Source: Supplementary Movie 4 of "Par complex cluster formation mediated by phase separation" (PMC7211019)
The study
The authors ask how Par3, Par6 and aPKC, conserved proteins that set up cell polarity, become locally concentrated. They work with Drosophila neuroblasts, cultured COS7 cells and purified proteins.

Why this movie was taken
It belongs to the test-tube experiments; there are no cells in it. Par3N, a truncated rat Par3 containing the N-terminal domain and the three PDZ domains, was made in bacteria, purified and labelled with the green dye iFluor 488. It is filmed without Par6β, at 25 µM, in a flow chamber made of a glass slide and coverslip, at room temperature. Green shows where Par3N is; the paper calls the bright green bodies droplets, and the dark area is the surrounding aqueous solution. Single panel. The printed clock appears to read hours:minutes:seconds and runs from 00:00:00 to 00:03:19; in the related figure, time zero is about 5 min after the protein was injected into the chamber. No scale is given.

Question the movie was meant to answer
How do the Par3N droplets behave over time, and do their shape, size, number or position change?

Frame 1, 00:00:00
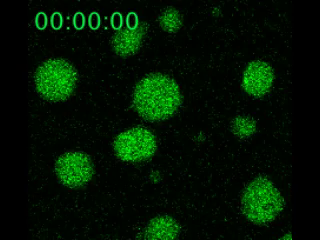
Purified Par3N has already separated into a protein-rich phase and a dilute one, with no Par6β, membrane or cell machinery to help it. The labelled protein fills compact bodies fairly evenly, while the surrounding solution gives very little signal. From other work, Par3's N-terminal domain polymerises head to tail, and its PDZ domains bind partners including Par6 and, for some, membrane lipids. Multivalent contacts built on such polymers probably hold these condensates together; in cells, similar assembly could concentrate Par proteins in a cortical patch.

The experiment asks what material Par3N forms on its own. A liquid would let touching droplets fuse and relax into one sphere under surface tension, whereas a gel or aggregate would stick and stay irregular.

About five minutes after injection, the droplets span a wide size range, suggesting that growth is well under way, by uptake of protein, by fusion, or both. Most are nearly round, as surface tension would produce. The droplet just below the large central one is oval, and another near the chamber region at lower right is egg-shaped; these could be unfinished fusions, contact with glass, or movement during scanning. The small faint bodies may be young droplets or ones lying out of focus. One frame cannot establish liquidity.

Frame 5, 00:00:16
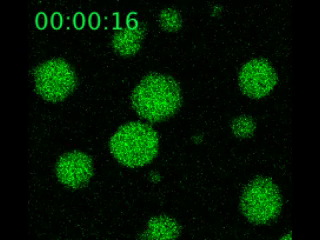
Two Par3N droplets widen and round up within 16 s, which suggests a deformable, probably liquid-like phase. The oval droplet below the large central one gains roughly half again in cross-section, fastest across its short axis, and ends nearly circular; the upper-right droplet broadens more modestly. Their signal stays about as strong, so protein density in the imaged slice has not obviously fallen.

Simple uptake from solution is unlikely to explain this, because neighbouring droplets sharing the same protein pool barely change. Relaxation of an in-plane fusion also fits poorly, since the oval's long axis lengthened instead of shortening. More probably these droplets recently settled and are spreading on the glass, sinking further into the imaged plane, or absorbing protein from a droplet above; one optical slice cannot separate these.

The growing droplet's edge has nearly closed the gap to its central neighbour, but no connecting neck is clear yet. If they touch, their response will test fluidity directly.

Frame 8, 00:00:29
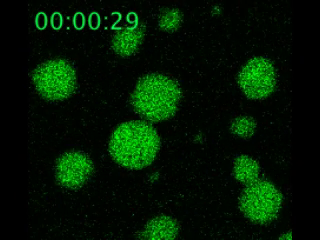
A preformed Par3N droplet has probably settled into the imaged plane beside the large lower-right droplet, and the two are already starting to join. The newcomer is absent at 16 s, yet by 20 s it is a compact body with strong signal, and by 29 s its cross-section has nearly doubled. Nucleation and growth from solution would hardly be this fast and local while nearby small droplets stay much the same. A dense droplet sinking through the optical slice, then perhaps flattening on the glass, fits better. This supports the settling explanation for the oval droplet, which is now rounder and widening more slowly.

A protein-filled bridge links the newcomer to its large neighbour from 24 s, and by 29 s it spans about half the newcomer's width, with well over half the signal of the bodies it connects. Widening that fast suggests that the protein phases have joined, although optical blur adds some signal between close edges. The central pair almost touches but shows no such bridge yet; an interfacial film, attachment to glass or high viscosity could delay it. Whether both necks keep widening will be the stronger test of liquidity.

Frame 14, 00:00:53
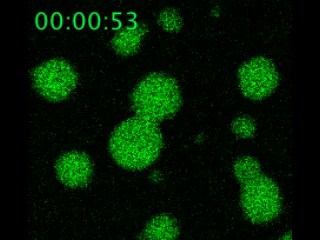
Par3N droplets are now coalescing, so the protein behaves as a viscous liquid that can flow between them, not as particles that merely stick. Both touching pairs have continuous, protein-filled necks that keep widening. The lower-right pair leads: its bridge is almost as wide as the smaller droplet by 53 s, giving a pear shape. The central pair joins between 33 and 37 s, and its neck then reaches roughly half a droplet's width.

Surface tension probably drives this, drawing protein into the sharply curved neck because a merged body exposes less surface to the solution. Watery droplets this small would normally merge far faster, so slow flow suggests high viscosity, low surface tension, or drag from the glass; reversible contacts between Par3N chains could supply the viscosity. The central droplets' centres have barely approached, as expected early in fusion or if glass holds them. The small lower-right lobe is about a fifth dimmer than at 29 s, perhaps because it is draining or thinning. Most isolated droplets hardly change, so contact explains the necks; the upper-right droplet, touching nothing, still widens by several percent, so settling or spreading continues alongside fusion.

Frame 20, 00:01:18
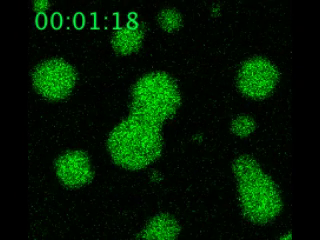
Par3N keeps filling the central neck, which widens from about half to two-thirds of a droplet's width, while the lower-right waist, already almost as wide as the smaller lobe, fills only slightly more. The central neck opens at about half its earlier rate, as expected when surface tension drives the flow: filling the neck blunts the sharp curvature that pulls protein in.

The outer ends of both bodies have hardly retracted, and the central lobes' centres have not visibly drawn together. This fits adhesion to the glass resisting shortening, with viscosity slowing it further. From 1:14 the upper central lobe also starts to widen away from the neck, so more than neck filling is happening; it may be sinking into the imaged plane or spreading. The smaller lower-right lobe remains dim, so it may be thinner there.

Preformed droplets still reach this plane. A faint, diffuse body surrounds one tiny droplet at 1:10 and is gone 4 s later, probably an unfocused droplet drifting past, and a small droplet appears at the upper-left edge by 1:14 and persists. Most isolated droplets stay round and similar in size, giving no sign of general growth.

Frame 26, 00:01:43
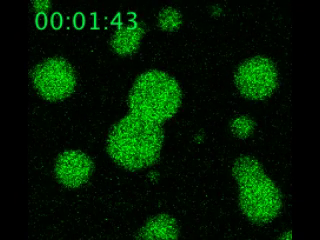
The upper central Par3N lobe is now the main thing changing: its cross-section grows by about 16% in 25 s and its rim sharpens, while the lower lobe and most isolated droplets barely change. Uptake from solution would not single out one lobe. The lobe more probably has been drawn down by its partner into the imaged plane, or is settling and spreading on the glass, as the oval droplet seemed to do earlier. Transfer from the lower lobe is possible only if that lobe thins in depth, since its outline does not shrink.

Neck filling slows to less than a third of its previous rate, leaving the central neck at just under 70% of a droplet's width. Blunter necks give surface tension less to pull on; drag on the glass or stiffening of Par3N contacts could slow the flow in the same way, and outline alone cannot separate these. The lower-right body keeps a shallow waist that varies from frame to frame. The central body does not shorten, but a lobe spreading outward could hide some shortening, so constant length is weaker evidence for pinning than it seems. Small droplets persist beside large ones without steady shrinkage, so no net transfer through solution shows over 25 s.

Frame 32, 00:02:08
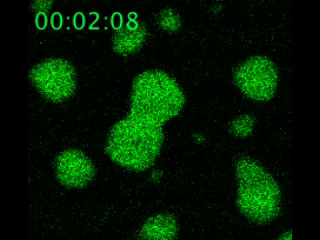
Both Par3N fusions have slowed until any change over these 25 s is lost in frame-to-frame variation. The central neck stays near 70% of a droplet's width, and the upper lobe, which had been widening, gains only a few percent more. The lower-right body keeps its tapered form and nearly its full length. The angular outlines at 2:08 affect separate droplets at once, so they reflect movement during the scan rather than protein flow.

A freely suspended liquid pair that opened its neck this far in tens of seconds should probably have kept rounding, so something now opposes or greatly slows the pull of surface tension. Attachment to glass is a plausible restraint: even the tiny faint droplets stay almost in place, where free ones would be expected to jiggle or drift. Stiffening of the Par3N network remains possible, and the two could act together. A 25 s window cannot tell very slow flow from a true stop. Most isolated droplets neither merge nor steadily grow or shrink, so without contact the population stays nearly stable on this timescale.

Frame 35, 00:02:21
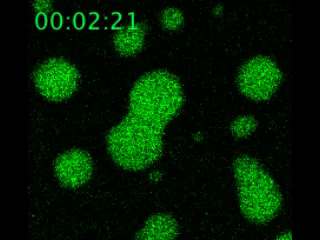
Par3N is probably still creeping into the central neck, which goes from about 70% to nearly three-quarters of a droplet's width by 2:21. The gain is small for 13 s and the outline at 2:08 was distorted, but it continues the direction of earlier filling, so surface tension has been slowed rather than balanced. The upper lobe has stopped widening measurably, and the lower-right body keeps its tapered form and nearly its full length. The droplets that looked angular at 2:08 are round again within seconds, which supports scan movement rather than protein flow as the cause.

A nearly fixed outline does not mean that Par3N molecules have stopped moving: chains could still exchange inside a droplet pinned to glass, whereas a stiffened network would slow them. Photobleaching can test exchange, and in the study's companion movie of Par3N droplets a bleached droplet regains signal from its rim inward over about two minutes. Those molecules therefore exchange with the solution, although that droplet's age and fusion history may differ. Here, tiny droplets persist near the large ones, so no net coarsening through solution shows.

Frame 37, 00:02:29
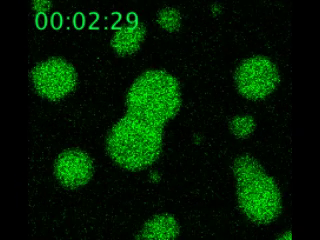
The Par3N condensates show no clear change over these 8 s, too short a time to tell slow neck filling from a stop. The central neck remains at about three-quarters of a droplet's width, and the lower-right body keeps its length and shallow waist. The central pair's upper lobe seems to slide sideways over the lower one, but isolated droplets at the same height shift equally while those lower down stay put, so this is movement during the scan, not protein flow.

Signal runs through the central neck about as strongly as through its lobes, which suggests one continuous protein phase rather than two droplets pressed together across a barrier. What has become slow is therefore probably the rounding of a joined body, not the joining itself. Drag or pinning on the glass, stiffening of Par3N contacts, or both still fit. The faint small droplets flicker but persist, giving no clear sign that they are dissolving to feed larger ones.

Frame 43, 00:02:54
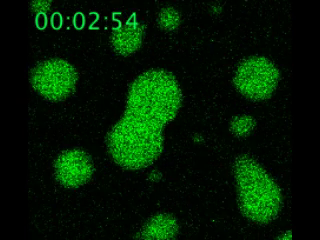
The Par3N in the joined bodies is still creeping into their waists, probably under surface tension and very slowly. The central neck reaches nearly four-fifths of a droplet's width, and its edge toward the left-hand droplets, once a distinct notch, is now mostly a gentle slope. The lower-right body's waist also looks shallower, giving a smoother teardrop. Each change is only slightly larger than the frame-to-frame jitter, but both go the way fusion predicts.

The central neck's opposite notch looks sharper, yet both sides have moved outward, and the difference between them is within scan distortion; it says little about local pinning. Neither body shortens measurably. A viscous liquid slowed by drag or partial anchoring at the glass now seems somewhat likelier than a fully set gel, without excluding gradual stiffening. Isolated droplets, including the faintest, persist at similar sizes over these 25 s.

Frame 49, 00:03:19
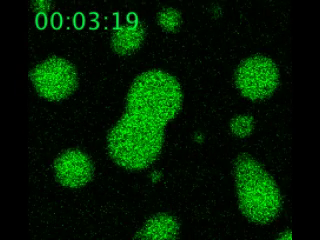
The Par3N condensates hold their shapes over these last 25 s, so any remaining flow into the fused bodies is too slow to separate from scan jitter. The central neck stays near four-fifths of a droplet's width and the whole body keeps its length. Its notch facing the left-hand droplets sharpens and softens from frame to frame, so the uneven neck is weak evidence for pinning. The lower-right teardrop likewise keeps its taper.

Over the whole movie, Par3N alone, at 25 µM, forms a condensed phase fluid enough for touching droplets to join, with necks opening fast and then filling ever more slowly for over two minutes. Viscosity plus drag or adhesion at the glass probably explains the incomplete rounding, though gradual stiffening remains possible. Most droplets without a touching neighbour keep nearly the same size and place, but the upper-right one ends with at least a third more cross-section, so settling, spreading or uptake also enlarges outlines here. Par6β is therefore not required for condensation or fusion in these conditions; whether it changes either needs a matched comparison.

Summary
Par3N condenses on its own into protein-rich bodies in a dilute solution, probably held together by multivalent contacts along head-to-tail polymers; a fragment with the N-terminal and three PDZ domains forms such filaments (PMC5583741). From 0:00 to about 0:29, the lower central and upper-right droplets widen and a new one appears beside the lower-right droplet, probably as droplets settle or spread on the glass. The newcomer is bridged to its neighbour from 0:24 and the central pair joins by about 0:37; surface tension probably draws protein into their necks.

The central neck is about half a droplet's width at 0:53, two-thirds at 1:18, 70% at 1:43 and nearly four-fifths at 2:54, then holds to 3:19. Filling therefore slows greatly but continues past two minutes. Between 1:10 and 1:43 the upper central lobe's section also grows by about a quarter. The lower-right pear becomes a teardrop. Neither body shortens by more than a few percent, so neither rounds up. Viscosity plus drag or attachment at the glass probably explains this, though stiffening remains possible. From other work, cells concentrate Par3 at the cortex; this movie shows only that Par3N can condense without cell machinery.

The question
Shape changes most where Par3N droplets touch: two pairs fuse (from 0:24 and 0:33), and their waists fill ever more slowly without reaching spheres. Size rises through fusion, but the upper-right droplet also widens untouched, fastest before 0:53 and slowly afterwards, ending with at least a third more cross-section. Most others change by only a few percent. Two fusions remove two separate bodies, while droplets arriving at lower right (by 0:20) and upper left (by 1:14) add two. Positions barely shift.

The movie answers clearly that Par3N droplets can fuse, but only partly how liquid they are, and it cannot show Par6β's effect. In the companion movie with Par6β, fusions are also slow and mostly incomplete over nearly ten minutes, so incomplete rounding is not special to Par3N alone. Two fusions in one optical slice are few.

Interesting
First, the necks fill while the bodies keep nearly their full length. Protein flows locally, but something holds the outer ends, probably adhesion or drag at the glass, or a stiffening network. I am confident of the shape and unsure of the cause, because the spreading upper lobe could hide some shortening. Repeating it on passivated glass, with photobleaching of young and old droplets, would help separate these.

Second, three outlines widen without obvious dimming: the lower central and upper-right droplets before any visible contact, and the upper central lobe after its fusion, while most neighbours barely change. Settling, wetting or being drawn into the imaged plane seems likelier than uptake, with moderate confidence. Fast three-dimensional imaging would show whether volume rises or the droplet only flattens.

Third, tiny faint bodies near larger ones persist in place to 3:19. They may be attached to the glass, or be caps of larger out-of-focus droplets. Their survival need not mean that Par3N exchanges slowly: in the companion movie of Par3N droplets, a wholly bleached one regains signal from the rim inward over about two minutes, so molecules enter from solution. Exchange can balance without net transfer, and 200 s may be too short for coarsening. Confidence is low; optical sections, longer filming and dilution of the surrounding protein would test this.

